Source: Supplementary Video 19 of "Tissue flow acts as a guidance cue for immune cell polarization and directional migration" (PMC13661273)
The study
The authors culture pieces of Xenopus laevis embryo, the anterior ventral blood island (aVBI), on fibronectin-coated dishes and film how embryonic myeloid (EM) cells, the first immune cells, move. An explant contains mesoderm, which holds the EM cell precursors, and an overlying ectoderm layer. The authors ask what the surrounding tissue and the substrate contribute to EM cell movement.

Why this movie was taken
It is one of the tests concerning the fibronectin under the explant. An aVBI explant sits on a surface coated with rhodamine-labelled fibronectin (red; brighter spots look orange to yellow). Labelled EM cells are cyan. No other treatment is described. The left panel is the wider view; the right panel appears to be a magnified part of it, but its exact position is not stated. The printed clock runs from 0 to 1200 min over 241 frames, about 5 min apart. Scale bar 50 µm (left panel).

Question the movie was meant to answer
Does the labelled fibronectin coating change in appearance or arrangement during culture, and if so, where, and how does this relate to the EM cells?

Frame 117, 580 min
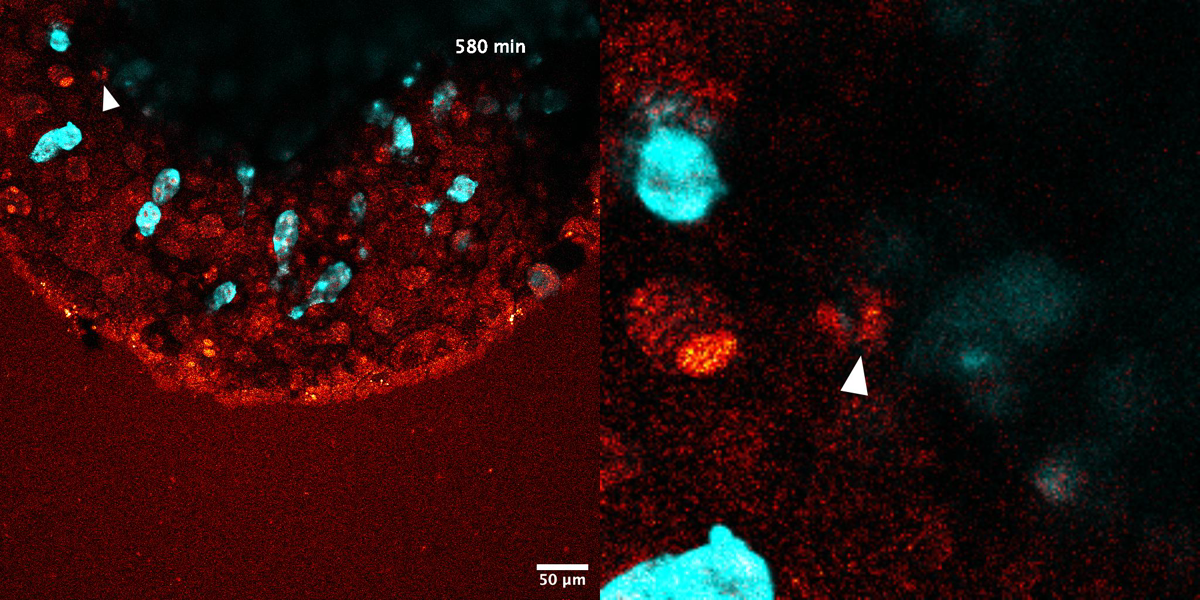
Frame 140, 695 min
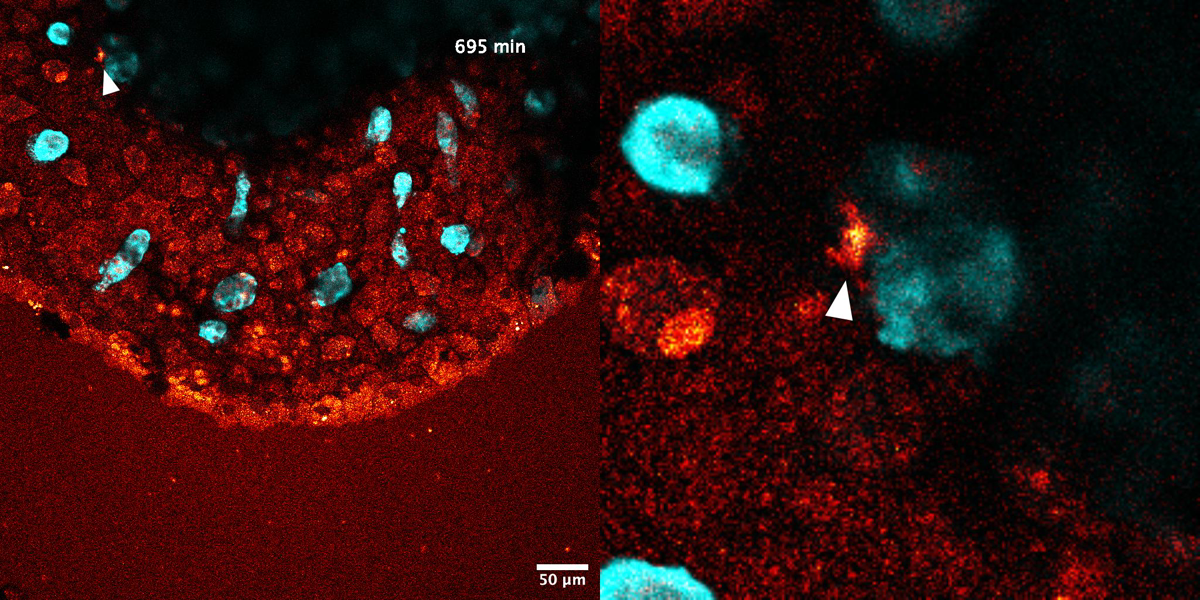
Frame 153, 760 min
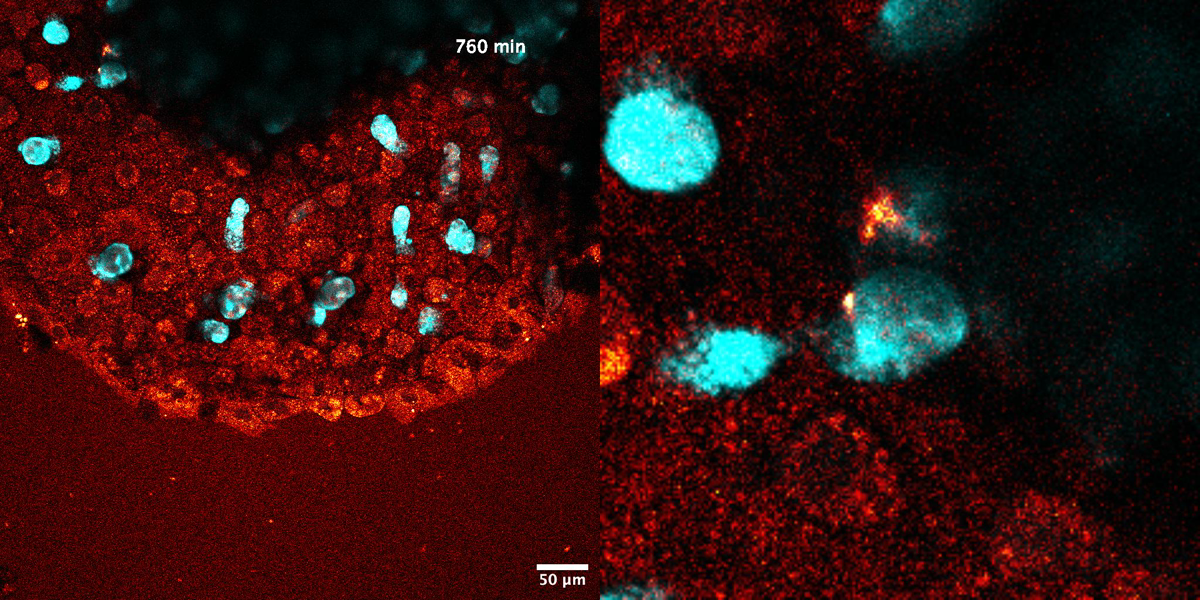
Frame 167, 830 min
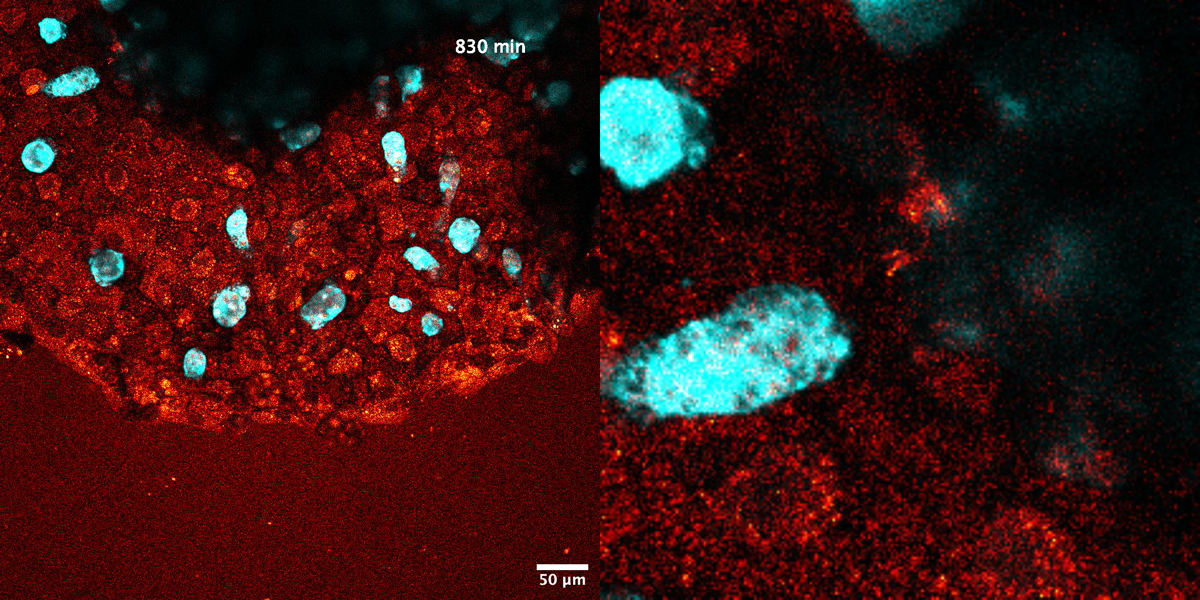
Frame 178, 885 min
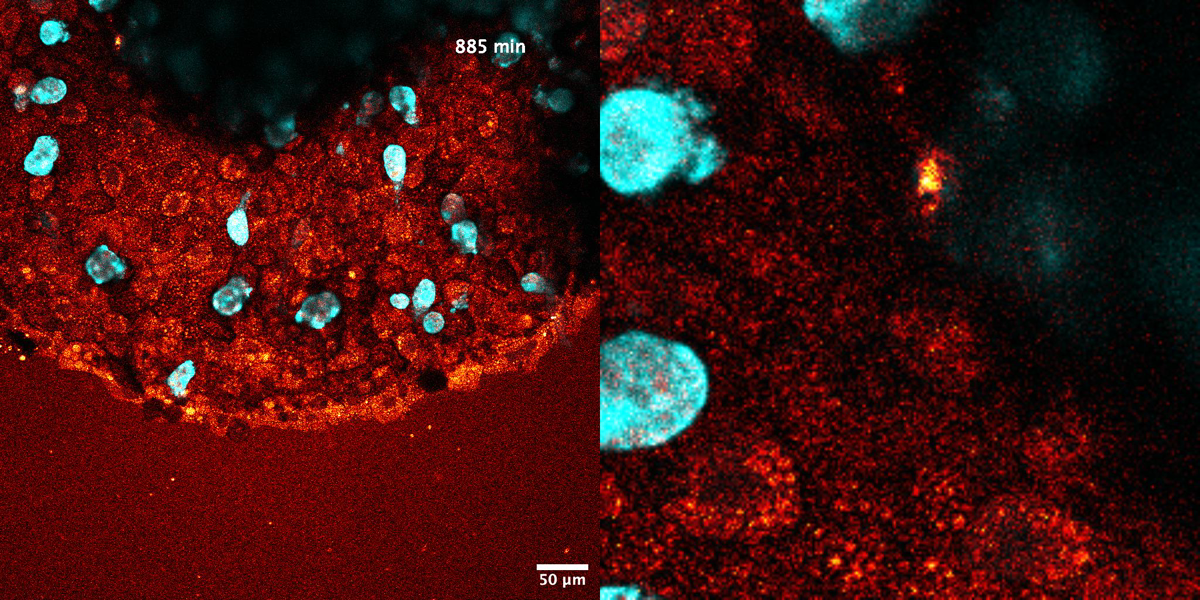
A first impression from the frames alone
A fibronectin strand appears drawn along an EM cell's flank and divides, leaving a bright spot on that cell. Seen: the labels overlap at 720 min, a thin line of fibronectin runs down the EM cell's edge at 750 min, and at 760 min the signal is split into a clump on a fainter EM body and a bright spot on the cell's flank. By 785 min the spot is gone from the cell and a new strand comes from the clump. Inference: the EM cell may pull off or take up a small piece of matrix. This is the most direct link in the movie between an EM cell and deformation of labelled fibronectin. It is a single event.

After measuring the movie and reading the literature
An immune cell may break one matrix strand
In one event, as an early frog immune cell moves away from a clump of fibronectin, a thin strand along the cell's edge appears to come apart and leave a bright spot on the cell for about 15-20 minutes, but whether the cell pulled and broke it is untested and no uptake is seen.

What cannot be tested comes first: this is one event in one cell of one explant, in a single plane, with no adhesion, tension or endosome marker. The only comparison movie gave 0 of 2 exits with a piece clearly carried off.

Embryonic myeloid cells leave the mesoderm at its rim, where this explant has a rare clump of rhodamine-fibronectin. The first reader saw a strand run down one cell's flank, divide, and leave a spot on the cell.

The observation holds. At 740 min a line about 17 µm long runs from the clump along the cell's edge. Its local signal is four times the largest of 8 null corridors, and it crosses a gap with no cyan, so it is not bleed-through. A gap opens at 755 min; at 760 min the gap is at noise and a compact spot remains on the cell. Only 4 of 96 other cell-frames have an edge peak as bright, 3 at one late site. The spot is lost by about 775 min, earlier than stated.

The cell moves about 8 µm and the clump much less, and strand signal is similar before and after the gap. That fits a tail pulled straight and parted by the departing cell, at about 0.5.

Several measurements point the other way. A fainter tail was already there at 680-705 min and shortened, so the strand is not newly drawn. Strand signal nearly halves at 745 min and returns at 750. Clump brightness more than doubles during the event, so no piece can be shown to leave it. A second piece seems cut from the clump at 810-835 min, mostly beside little EM label, and looks joined again at 840 min. Whole-field focus is steady, but the fibre's own depth is unknown, so an intact fibre leaving the plane remains the main rival, about 0.35. Uptake is not shown: no spot can be followed inward and bright EM cells are redder in general.

The source paper reports that EM cells move through and interact with the endogenous mesh inside the mesoderm, and that coating fibres are rare (4 explants with, 17 without) with 'little to no interaction' with EM cells. One brief contact is compatible with that. Figure images were not available; the legend, text and review file do not mention the event. Quail germ cells moving among fibronectin fibrils are the nearest case elsewhere.

So: a real strand, gap and transient spot; a plausible but unproven pull and break; ordinary in kind.

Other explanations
1. Local depth change: an intact fibre tilts in and out of the plane. About 0.35. For: the flicker at 150 and the reversible gap at 163-169, clump brightness swing. Against: smooth 151-154 sequence; whole-field focus steady, though this does not test the fibre's own depth.
2. The mesoderm pulls the clump and tail; the EM cell is a bystander. About 0.15. For: clump moves inward; a piece also separates at 166-168 with little EM label nearby. Against: the cell accounts for most of the separation.
3. Uptake by the EM cell: under 0.05 as shown, because no spot can be followed inward. Raised red inside bright EM regions is general (frame 130: 67 against 30 outside; 205: 78 against 39). Not excluded, since there is no endosome marker.
4. Noise, bleed-through, compression, or a neighbour's membrane fold: under 0.03; the strand is 4 times the largest null at frame 149 and crosses a cyan-free gap.

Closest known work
Nearest opened: PMC13661273 itself, which reports EM cells moving through and interacting with mesodermal fibronectin fibres. Left as new: one apparent parting of a strand of coating fibronectin at an EM cell, with a short-lived spot. PMC6447691 (opened): live quail germ cells moving around and between labelled fibronectin fibrils and displacing laminin; no strand parting in the passages read; different cell. PMC3741624 (passages opened): stem cells harvest plasma fibronectin and stretch fibrils; non-immune, no break by a leaving cell. PMC10881148 (abstract only): macrophage migration differs on fibronectin and laminin. No match to the exact event in 9 searches, which cover titles and abstracts only.

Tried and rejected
Following the spot into the cell after 770 min: maxima at 158-165 cannot be told from general red in bright EM cells. A spot at (212,283), frame 157, is 13.5 px outside the contour and cannot be joined to it. Clump mass balance: clump red rises, not falls. Detached pieces as an EM-specific event: the detector flagged pieces in 33 of 91 frames, including ectoderm specks and areas near the printed arrow, so the detector alone is not specific. Before frame 148 the strand-signal measure is unreliable because one null corridor reaches 29,628-37,487 in frames 143-147. First boundary null stopped with an error and was rerun.

